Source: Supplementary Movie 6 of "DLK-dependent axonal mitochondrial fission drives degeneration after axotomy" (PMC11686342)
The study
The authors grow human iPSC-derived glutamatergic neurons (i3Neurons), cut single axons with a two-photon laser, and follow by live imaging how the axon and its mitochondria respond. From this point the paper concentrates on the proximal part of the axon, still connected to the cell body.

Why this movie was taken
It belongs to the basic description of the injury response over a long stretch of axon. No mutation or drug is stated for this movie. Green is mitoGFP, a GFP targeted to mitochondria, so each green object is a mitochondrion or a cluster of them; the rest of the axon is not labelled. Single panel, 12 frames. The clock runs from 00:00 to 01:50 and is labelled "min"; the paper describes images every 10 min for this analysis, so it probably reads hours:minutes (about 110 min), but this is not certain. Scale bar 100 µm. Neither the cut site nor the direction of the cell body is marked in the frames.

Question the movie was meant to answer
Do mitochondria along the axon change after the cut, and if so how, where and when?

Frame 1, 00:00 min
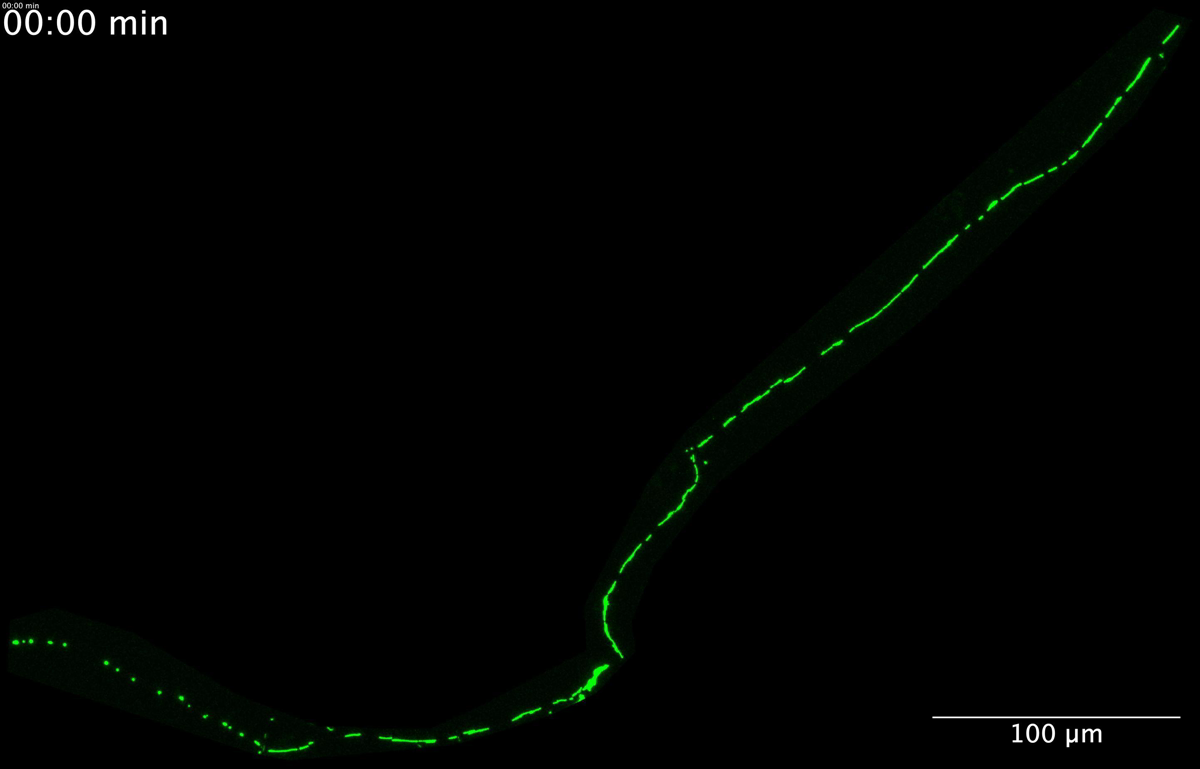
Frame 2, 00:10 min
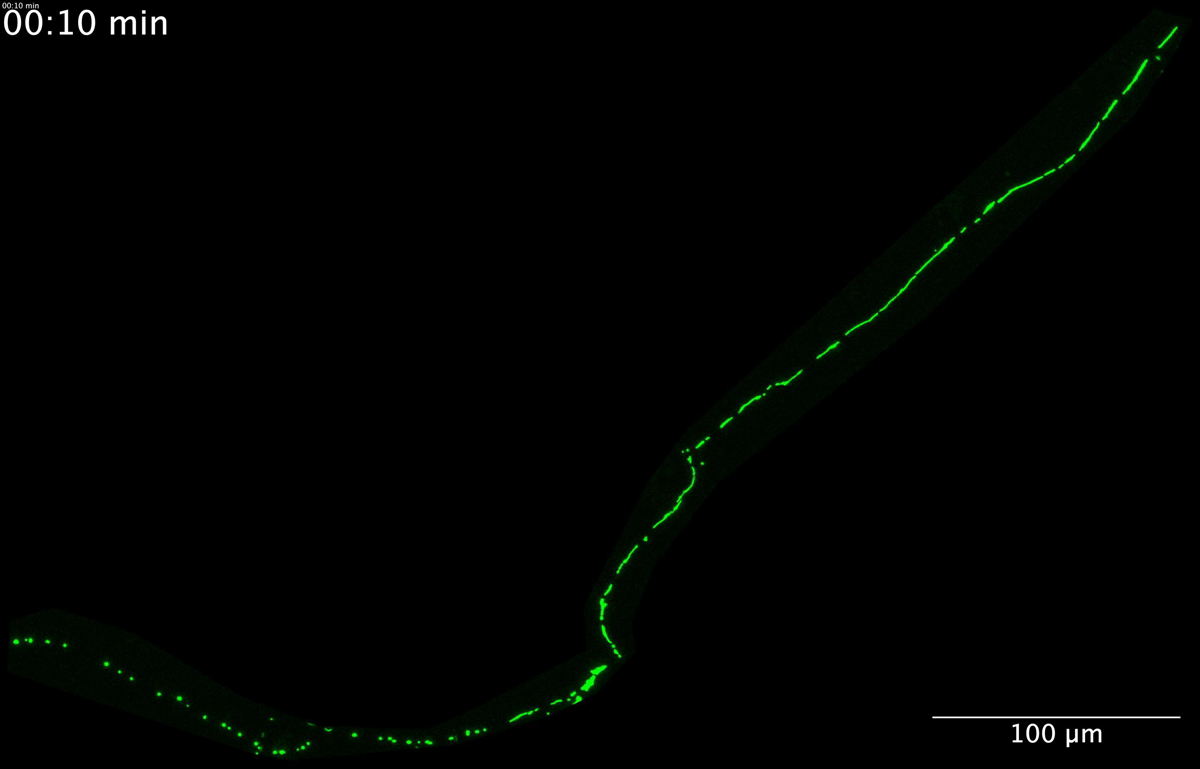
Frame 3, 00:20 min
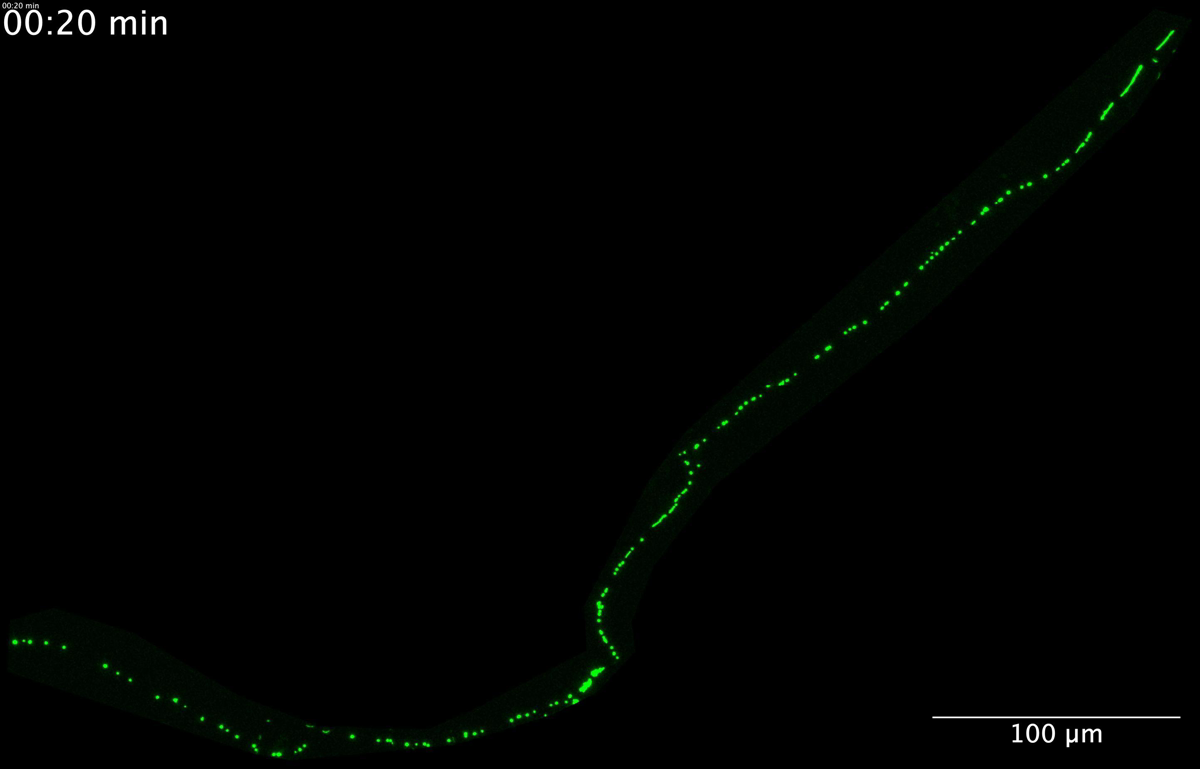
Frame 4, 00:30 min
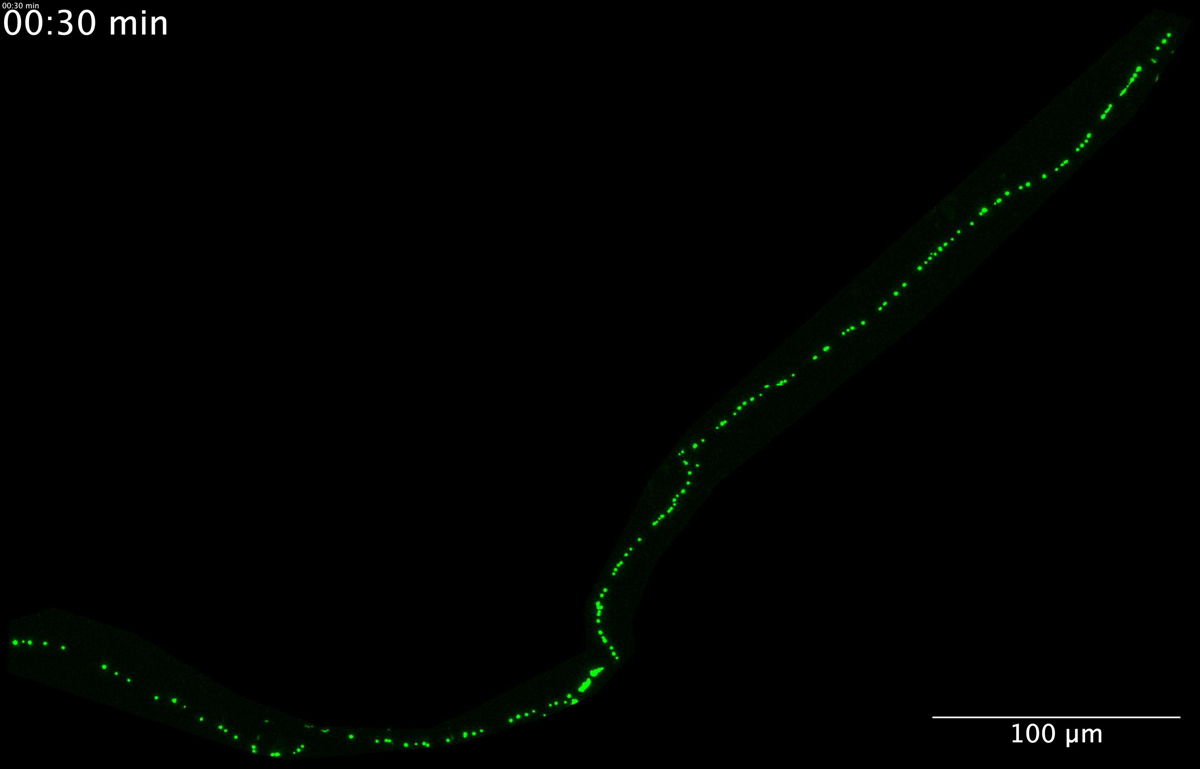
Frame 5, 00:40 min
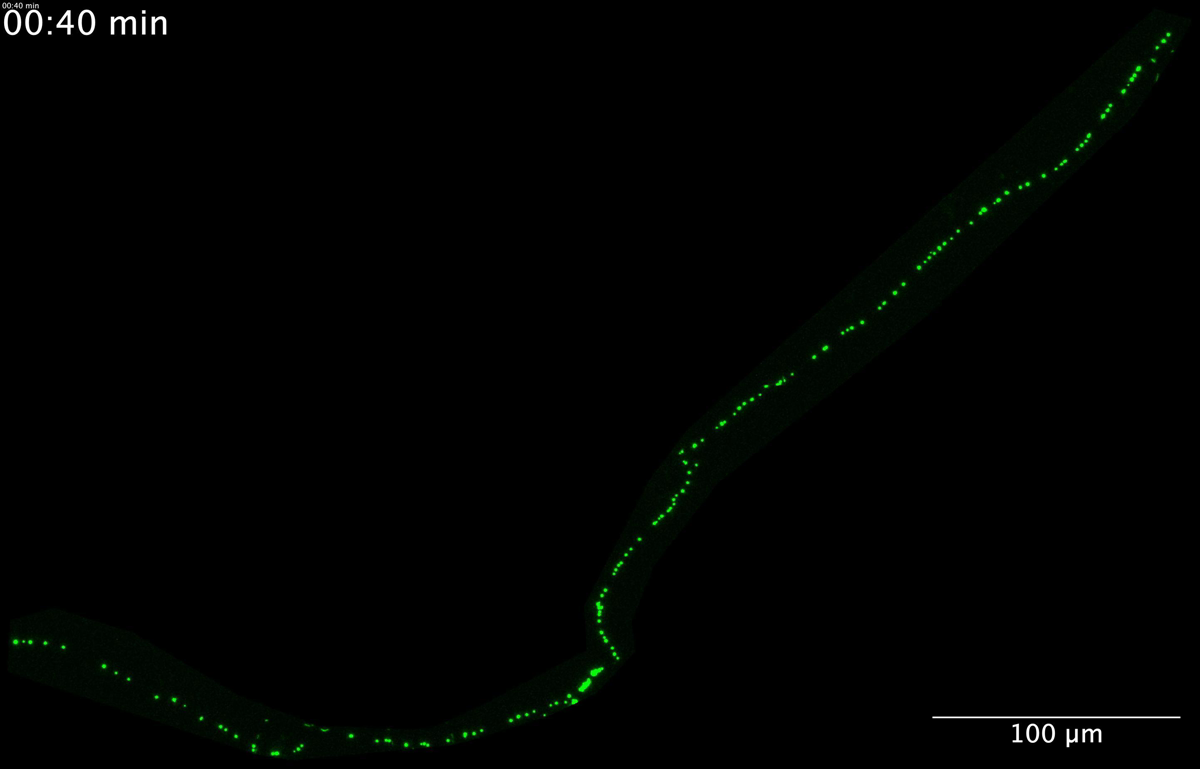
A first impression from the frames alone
The mitochondrial fragmentation front speeds up with distance, or has two phases: a slow local advance, then a near-simultaneous switch of several hundred micrometres. Seen: the fragmented zone gains about 90 µm between 00:00 and 00:10 and stops near the thick cluster at the bend. By 00:20 about 350 µm more has converted, and by 00:30 the rest. Known: simple diffusion from a cut should slow with distance. Inference: the signal may regenerate itself (calcium entry or release, NAD+ or energy collapse), or distant mitochondria may share one early signal and respond after a delay. A 10-minute interval cannot separate a fast wave from a synchronous switch. One axon only.

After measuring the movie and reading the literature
Axon mitochondria break up in an uneven jump
In the one long cut nerve fibre filmed, break-up of mitochondria advanced roughly 100 µm in ten minutes and then about 350 µm in the next ten, leaving a slower patch behind it, and finished only gradually at the far end, so it progressed unevenly rather than steadily speeding up.

What could not be tested comes first. Only one axon is filmed over several hundred micrometres, every 10 minutes, with no marked cut, no pre-cut frame and no signal sensor. The mechanism is therefore open.

The reader asked whether mitochondrial break-up accelerates along the axon. I straightened the axon and followed each mitochondrion. The fully dotted zone ends near 115, 212 and 560 µm at 00:00, 00:10 and 00:20, so the unequal advance is there (1 of 1 axon). The middle edge is softer than it looks: chains at 238-295 µm are already partly split at 00:10 while one at 216-228 µm is intact. Counting those, the advances are nearer 180 and 265 µm.

Two features argue against steady acceleration. At 00:20 a patch at 310-358 µm is still elongated or beaded while mitochondria beyond it are dots. At the display threshold 8 of 8 mitochondria at 370-535 µm are ahead of all 3 in the patch, but over five thresholds this is 0, 8, 8, 5 and 7 of 8, and the trend is significant at two of them. It is a visible local lag, not a strong statistical result. Then the far end is slow: the chains at 565-610 µm barely change by 00:20 and finish at 00:40-00:50. Over the whole converting length the order is still away from the cut (rho -0.62, p = 0.004).

Near the cut, 4 of 4 movies show later conversion with distance, median 85 s at 100-150 µm and exponent 1.3±0.25: linear to slowing. This is much faster than Movie 6 between 115 and 212 µm, a mismatch I cannot explain.

The source paper reports the wave and cites this movie. Its 23-axon average rises by half at about 15-20 min at 200-300 µm and about 40 min at 400-500 µm, without acceleration (by eye). Another axon is intact at 400-500 µm at 30 min and fragmented at 60, so timing varies between axons. Near the cut, calcium peaks at once and largely falls by two minutes, and buffering it blocks fission.

I favour the known calcium-dependent response with uneven local delays (45%), hardly above a steady or slowing front with ordinary scatter (40%). A self-regenerating wave is possible but untested. What is left as new beyond the source paper is only the single-axon profile. Filming many axons at seconds' resolution, with a calcium sensor, would decide.

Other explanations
1. Steady or slowing front plus ordinary scatter between axons and mitochondria (about 0.40). For: Fig 1j by eye gives half-rise at about 15-20 min at 200-300 µm and about 40 min at 400-500 µm, about 8-10 µm/min; near-cut half-times scale as distance^1.3±0.25; the fuzzy frame-2 edge shrinks the speed ratio to as little as 1.5. Against: 97 then 350 µm if only fully dotted zones count, and the lagging patch.
2. Self-regenerating wave or regime switch (about 0.08). For: square-root-of-time spread from 115 to 212 µm in 10 min would put 550 µm at about 95 min, not about 24 (arithmetic; weaker if the frame-2 edge is farther out). Against: patchy order, slow far end, no sensor; known apoptotic trigger waves keep a constant speed (Xenopus extract).
3. Delay at the cluster or bend, then release (about 0.04). Against: mitochondria at 216-228 µm, before the cluster, were intact while chains just beyond it at 266-295 µm were already splitting.
4. Clock, tile-order or imaging artefact (about 0.03). The clock is regular, but true intervals cannot be verified.

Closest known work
Nearest: PMC11686342 (opened; source): the same wave in binned averages. Left as new: only the single-axon profile, with unequal advances, a lagging patch and a slow far end.
PMC8209475 (opened, passages): axotomy causes Drp1- and MCU-dependent fission, binned by 100 µm at 2 h and later, strongest near the lesion; no minute-scale front in the passages read.
PMC3264548 (opened, passages): calcium waves within seconds of axotomy in Drosophila; no fission front.
PMC11237086 (opened, passages): apoptotic trigger waves in Xenopus extract, constant speed.
PMC9915495 (not opened, abstract only): preprint of the source.
PMC11639682 (not opened, abstract only): ferroptotic waves between cells, about 5.5 µm/min.

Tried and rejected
Steady acceleration: rejected as a general rule (Fig 1j, near-cut movies, slow far end). A stop at the bend: rejected. Results against my own reading: the out-of-order lag vanishes at threshold 50 and is significant at only 2 of 5 thresholds; the frame-2 edge is fuzzy; the whole-length order is by distance (rho -0.62). Extrapolating near-cut timing predicts 212 µm at about 2 min and 550 µm at about 8 min, too early for Movie 6; unexplained (different axons, an unknown cut position, or a real slow phase). Near-cut half-times use an occupied-length measure, hand-set territories and cut positions; one Movie 4 territory at 130 µm gave no half-time. Movie limit reached; Movies 5 and 7 unopened.

